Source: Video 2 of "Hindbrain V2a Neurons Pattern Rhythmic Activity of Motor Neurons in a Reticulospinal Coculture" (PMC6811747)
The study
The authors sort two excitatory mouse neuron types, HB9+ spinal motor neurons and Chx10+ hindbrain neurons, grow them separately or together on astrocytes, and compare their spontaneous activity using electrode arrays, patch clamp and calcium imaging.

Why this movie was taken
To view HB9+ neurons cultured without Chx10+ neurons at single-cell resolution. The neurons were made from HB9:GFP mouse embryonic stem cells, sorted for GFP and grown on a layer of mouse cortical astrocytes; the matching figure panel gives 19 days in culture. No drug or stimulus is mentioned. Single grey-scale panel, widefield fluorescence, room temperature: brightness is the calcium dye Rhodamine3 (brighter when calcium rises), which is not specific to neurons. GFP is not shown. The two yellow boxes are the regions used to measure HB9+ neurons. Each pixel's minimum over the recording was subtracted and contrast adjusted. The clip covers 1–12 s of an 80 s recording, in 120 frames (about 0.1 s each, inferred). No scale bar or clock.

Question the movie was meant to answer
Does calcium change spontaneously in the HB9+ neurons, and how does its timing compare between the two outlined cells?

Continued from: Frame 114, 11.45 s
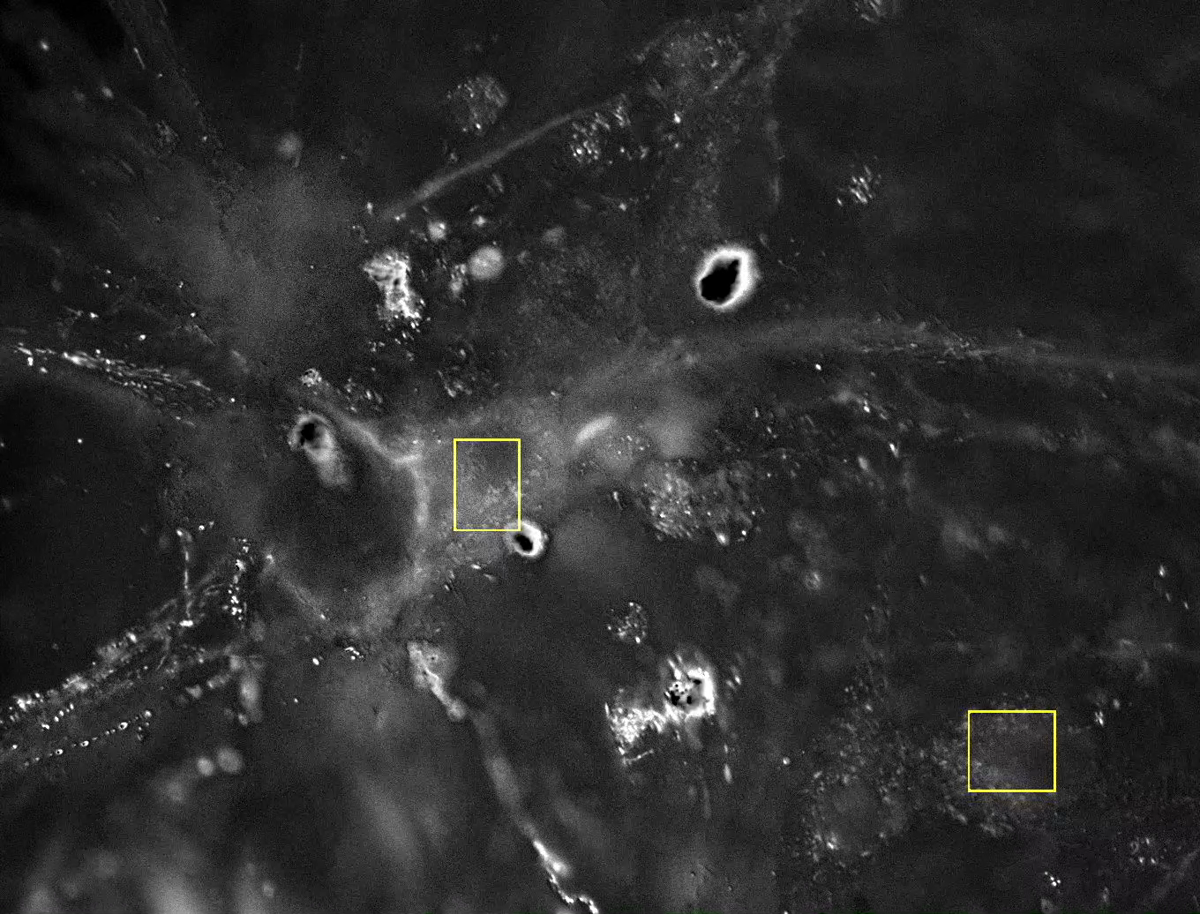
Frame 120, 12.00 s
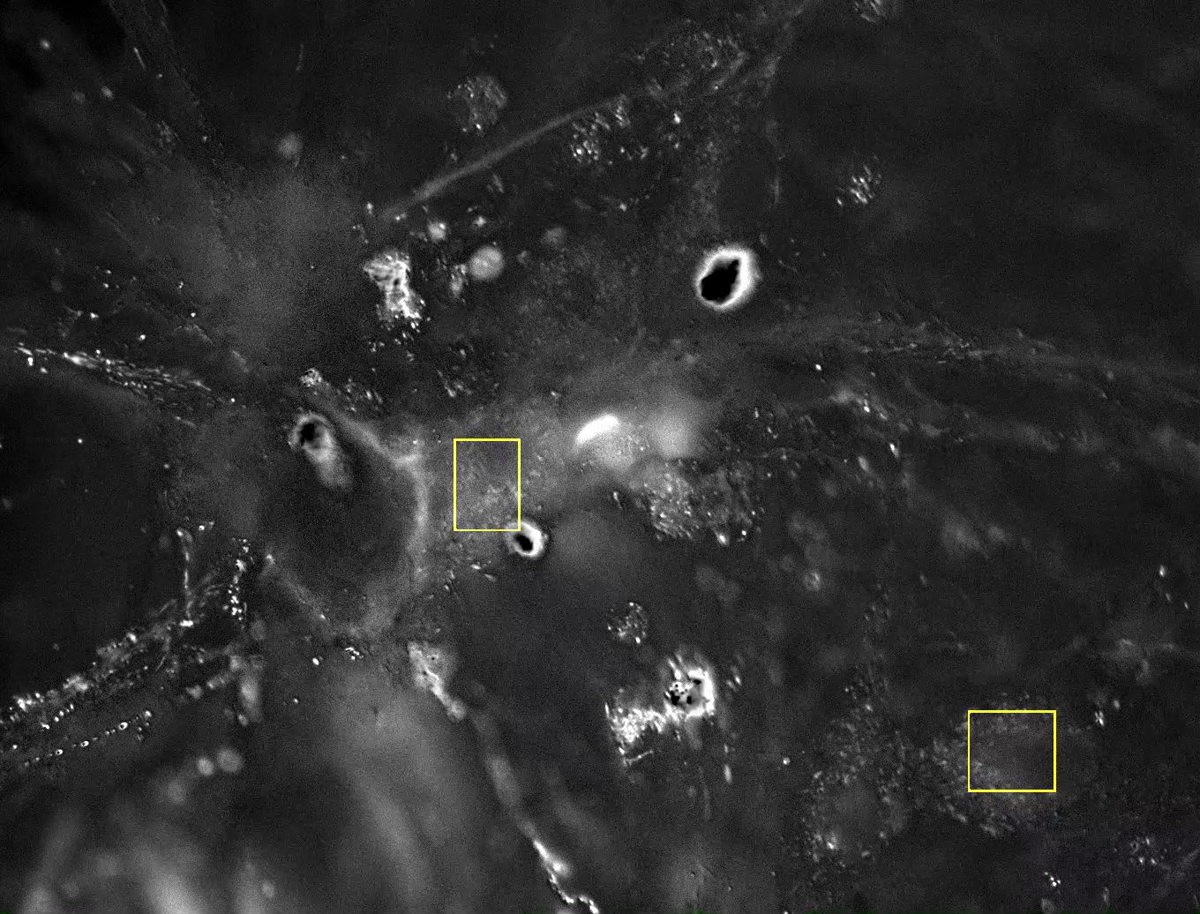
The left HB9+ neuron is clearing its latest load in the usual order. Its upper-right process loses most of its signal by 12.00 s and the outer soma dims, while the boxed centre fades less. The dark upper part of the box brightens for one more frame, to 11.54 s, while the outer soma already dims. That delay suits calcium diffusing into a nucleus or simply into the core of a thick soma.

The short segment beyond the soma and the rounded area beside it keep brightening as the neuron recovers, and so do blurred areas below the lower-left band. They probably belong to other cells, perhaps astrocytes releasing stored calcium. Most of these rises were under way from about 10.3 to 10.5 s, so the 11.45 s burst did not start them, although it could have added to them.

Across this clip, the left neuron fires about eight clear, irregular bursts and one weaker one, while unoutlined neurites fire at other times. The right neuron brightens only as a slow, steady ramp, without a step at any of them. That argues against tight synchrony here, but dye loading, drift or undetected single spikes could hide activity in the right cell.

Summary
Cultured HB9+ motor neurons fire spontaneous spike bursts. Each burst probably opens voltage-gated calcium channels, and pumps and exchangers then clear the load. The left outlined neuron showed eight clear rapid transients, at about 1.46, 2.20, 3.13, 4.33, 4.79, 6.27 (weaker), 7.01 and 11.45 s, and a faint one near 2.48 s. Calcium rose across its soma and processes within a frame or two, as spikes would predict, then fell first in the processes and outer soma and last in the core. Gaps were about 0.5 to 1.5 s, except for a pause of 4.4 s before the last burst, so loads often added up. The right neuron showed only a slow, steady ramp, larger than that of its surroundings, without any step.

Unoutlined neurites were active too. One widely branched set lit up across the field at about 2.02, 4.05, 6.18, 8.03 and 10.98 s, within a frame or two and without the left soma. Other sets lit up at about 5.0 and 9.0 s.

Slower signals, probably from astrocytes, overlapped this firing. One spread beside the right neuron and faded by about 4 s. Another crept along a process toward the left soma and around its edge from about 7 to 11 s. Late rises beyond and below that soma began at about 10.3 to 10.5 s and continued to 12.00 s.

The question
The movie answers partly. Calcium clearly changes in the left HB9+ neuron with no stimulus mentioned. The fast rises between 4.24 and 4.33 s and between 11.35 and 11.45 s show it best, with quiet frames such as 1.00 and 9.78 s for comparison. The right neuron shows no step at any of these bursts, so the pair is not tightly synchronous here. In the study's companion recording of coordinated HB9+ neurons, the same kind of measurement finds both outlined cells jumping together five times, so shared bursts can be seen this way when they occur. With no event in the right cell, no lag or correlation can be measured. Its ramp may be slow calcium change, dye or focus drift; the background also creeps upward. Weak loading or undetected single spikes could hide its activity, minimum subtraction removes resting brightness, and 11 of 80 s may miss its active periods.

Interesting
The branched neurites lit up 0.1 to 0.5 s before four left bursts (2.20, 4.33, 6.27 and 11.45 s), but not before the others, and once with no burst after. They could carry excitatory input, but random timing would give so good a match roughly one time in fifteen, so confidence is low. Tracing them to a soma, recording both cells and blocking glutamate and acetylcholine receptors would test it.

The slow wave takes nearly 4 s to travel about one soma length, far slower than the neurites' activity. Waves through cultured astrocytes travel at about 9 to 23 µm per second (PMC5640625), but without a scale bar this one cannot be compared. It reached the soma's edge by about 9.8 s, well before the 11.45 s burst, so a causal link is doubtful. I am confident that it spreads, less so of its cell type. An astrocyte marker and blocking IP3-dependent release would test this.

After a burst, calcium lingers in a rounded core of the left soma, and twice the core still rises while the outer soma falls (1.65 and 11.54 s). A nucleus could explain this, but in hippocampal neurons the nuclear envelope hardly slows calcium (PMC1950097), so diffusion distance and thickness may matter more than the envelope. Confidence is moderate. Faster confocal imaging with a nuclear label would help.

